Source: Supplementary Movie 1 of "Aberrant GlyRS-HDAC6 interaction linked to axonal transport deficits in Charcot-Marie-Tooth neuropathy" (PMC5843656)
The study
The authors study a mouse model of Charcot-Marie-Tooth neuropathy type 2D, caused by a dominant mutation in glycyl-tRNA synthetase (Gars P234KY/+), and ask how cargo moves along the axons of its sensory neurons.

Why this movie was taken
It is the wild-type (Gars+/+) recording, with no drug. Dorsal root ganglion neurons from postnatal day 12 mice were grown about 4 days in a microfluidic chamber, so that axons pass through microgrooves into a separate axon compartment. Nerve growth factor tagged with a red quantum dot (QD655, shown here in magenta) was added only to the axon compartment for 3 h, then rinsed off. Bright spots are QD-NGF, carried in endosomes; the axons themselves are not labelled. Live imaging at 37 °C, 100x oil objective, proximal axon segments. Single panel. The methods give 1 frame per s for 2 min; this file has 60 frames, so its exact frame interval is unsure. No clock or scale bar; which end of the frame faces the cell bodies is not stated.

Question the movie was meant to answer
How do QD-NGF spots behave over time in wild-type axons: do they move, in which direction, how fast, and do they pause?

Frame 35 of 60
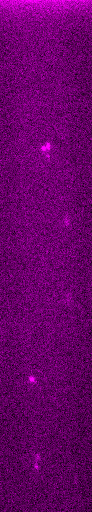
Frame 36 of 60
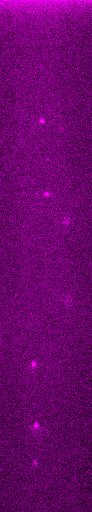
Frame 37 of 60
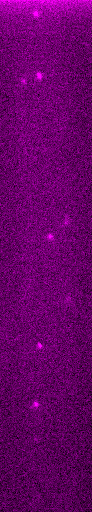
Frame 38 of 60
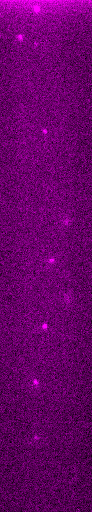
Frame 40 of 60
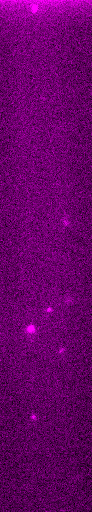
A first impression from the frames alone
A shared fork: two endosomes cross from one lateral line to the other by the same route, while a third passes straight on. Seen: endosome A (frames 31-46, the later 'companion') and endosome B (frames 46-60, the one that stalled and stepped back) both start on the same lateral line. Each then slants across the main path and ends on the opposite line, by nearly the same route about 15-20 frames apart. The brightest endosome (frames 37-54) reaches the same branch point on the same starting line but stays on its own side to the exit. It and B may be the pair that entered together around frames 34-36. The notes treat lane crossing as a single event at frames 39-41, but it repeats. Established: microtubules inside a thin axon are roughly parallel, and cargo can switch tracks. Inference: a repeated route with a choice suggests a fixed structure, such as an axon branch, axons crossing in a bundle, or a microtubule junction. If the shared start is one axon, cargo is being sorted at a branch. If not, two unresolved axons overlap there.

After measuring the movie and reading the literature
Apparent endosome fork is probably axons crossing
In one movie, two growth-factor-carrying endosomes take the same slanting route while a third goes another way from nearly the same spot, most likely because several thin axons overlap in one groove, although no axon was labelled and a true branch cannot be ruled out.

The decisive test cannot be run: no membrane or microtubules were labelled, so whether the routes are one axon or several is inferred.

What is seen is clear. In this wild-type field, quantum-dot NGF endosomes follow fixed routes. Two endosomes, A (frames 31-46) and B (frames 54-60 after a stall and small back-step), leave the lower-left line and cross to the upper-right line, agreeing within about 1.6 px. One, the brightest, leaves from nearly the same place but keeps left, ending 31 px (about 5 um) from A's route by y 255. A disappears for one frame, with no other spot to account for its reappearance; B is continuous. Fixed spots show no drift.

I favour overlapping axons at about 70%. The routes spread across about 6.4 um, using the scale read from Fig. 3c, close to the roughly 8 um groove in Supplementary Fig. 5, where strands and spots lie at several positions. The slant crosses a middle route used in both directions, and 0 of 5 endosomes followed through the crossing changed route. By established anatomy, distal branches converge toward the cell body, so a fork facing retrograde cargo would be unusual.

Three measurements weaken this. First, the brightest endosome runs 2.8-3.6 px right of the A/B line before leaving left, which would suggest two crossing axons, but on the middle route spots on one apparent line also differ by up to 3.7 px (SD 1.2; 2 of 32 points at 2.8 px or more). The offset is suggestive only. Second, a spot at frames 20-25 uses the upper slant, but its origin is unclear; a faint frame-19 spot would make it a switch from the middle route. Third, B and the brightest entered close together and the stem is not separable below y 440. A true branch stays at about 12-15%, and three endosomes cannot test a sorting rule.

None of 5 other movies shows separated crossing routes in projection, but these are other fields. The source text passages read do not discuss lateral routes; its wild-type kymograph, apparently this movie, folds them onto one axis. The nearest opened paper, PMC9008462, describes the same kind of transport in DRG microchannels without a fork in the passages read. What remains new is a description of one field, with a modest lesson: a one-line kymograph here pools several routes.

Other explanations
1. True axon branch or re-joining collateral, with cargo going to different limbs (about 15%). For: near-coincident start; B and the brightest arrive together; the stem offset does not clearly exceed the control. Against: retrograde fork is unusual; limbs become micrometres apart; only 3 endosomes, so no sorting rule is testable.
2. One broad axon or a microtubule junction within it (about 10%). For: stem offset could fit inside one axon; possible switch at f19-25. Against: limbs up to 6.4 um apart; 0 of 5 followed endosomes switch at the crossing.
3. Identity swap by blinking (about 4%). Against: A misses one frame and is bridged in line; B is continuous.
4. Drift (about 1%). Against: fixed spots do not move.

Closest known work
Nearest opened: PMC9008462 (keyword passages), BDNF-QD655 in DRG axons in 10 um microchannels, linear active transport almost all retrograde, 2 temporary reversals. Same kind of assay; no route crossing or fork in the passages read. PMC4735336 (keyword passages): fluorescent NGF in DRG axons, about 10% anterograde when NGF is given distally; no route choice in the passages read. PMC5843656 (source, opened): same movie, one-dimensional analysis. PMC12872394 (opening only): direction of signalling-endosome transport. Left as new: only the description of reused, crossing routes in this one field; no new mechanism. Searches gave no direct match.

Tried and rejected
Blink swap of A or B: unlikely. Drift: rejected. Stem offset as decisive evidence for two axons: withdrawn after the middle-route control reached 3.7 px, 2 of 32 points at 2.8 px or more. Entry lane predicting exit, using dim spots at f13-25: cannot be linked. Spot width as a depth cue: rejected, saturation. Claim that no spot ever turns at the crossing: narrowed to 0 of 5 followed, with one unresolved event.

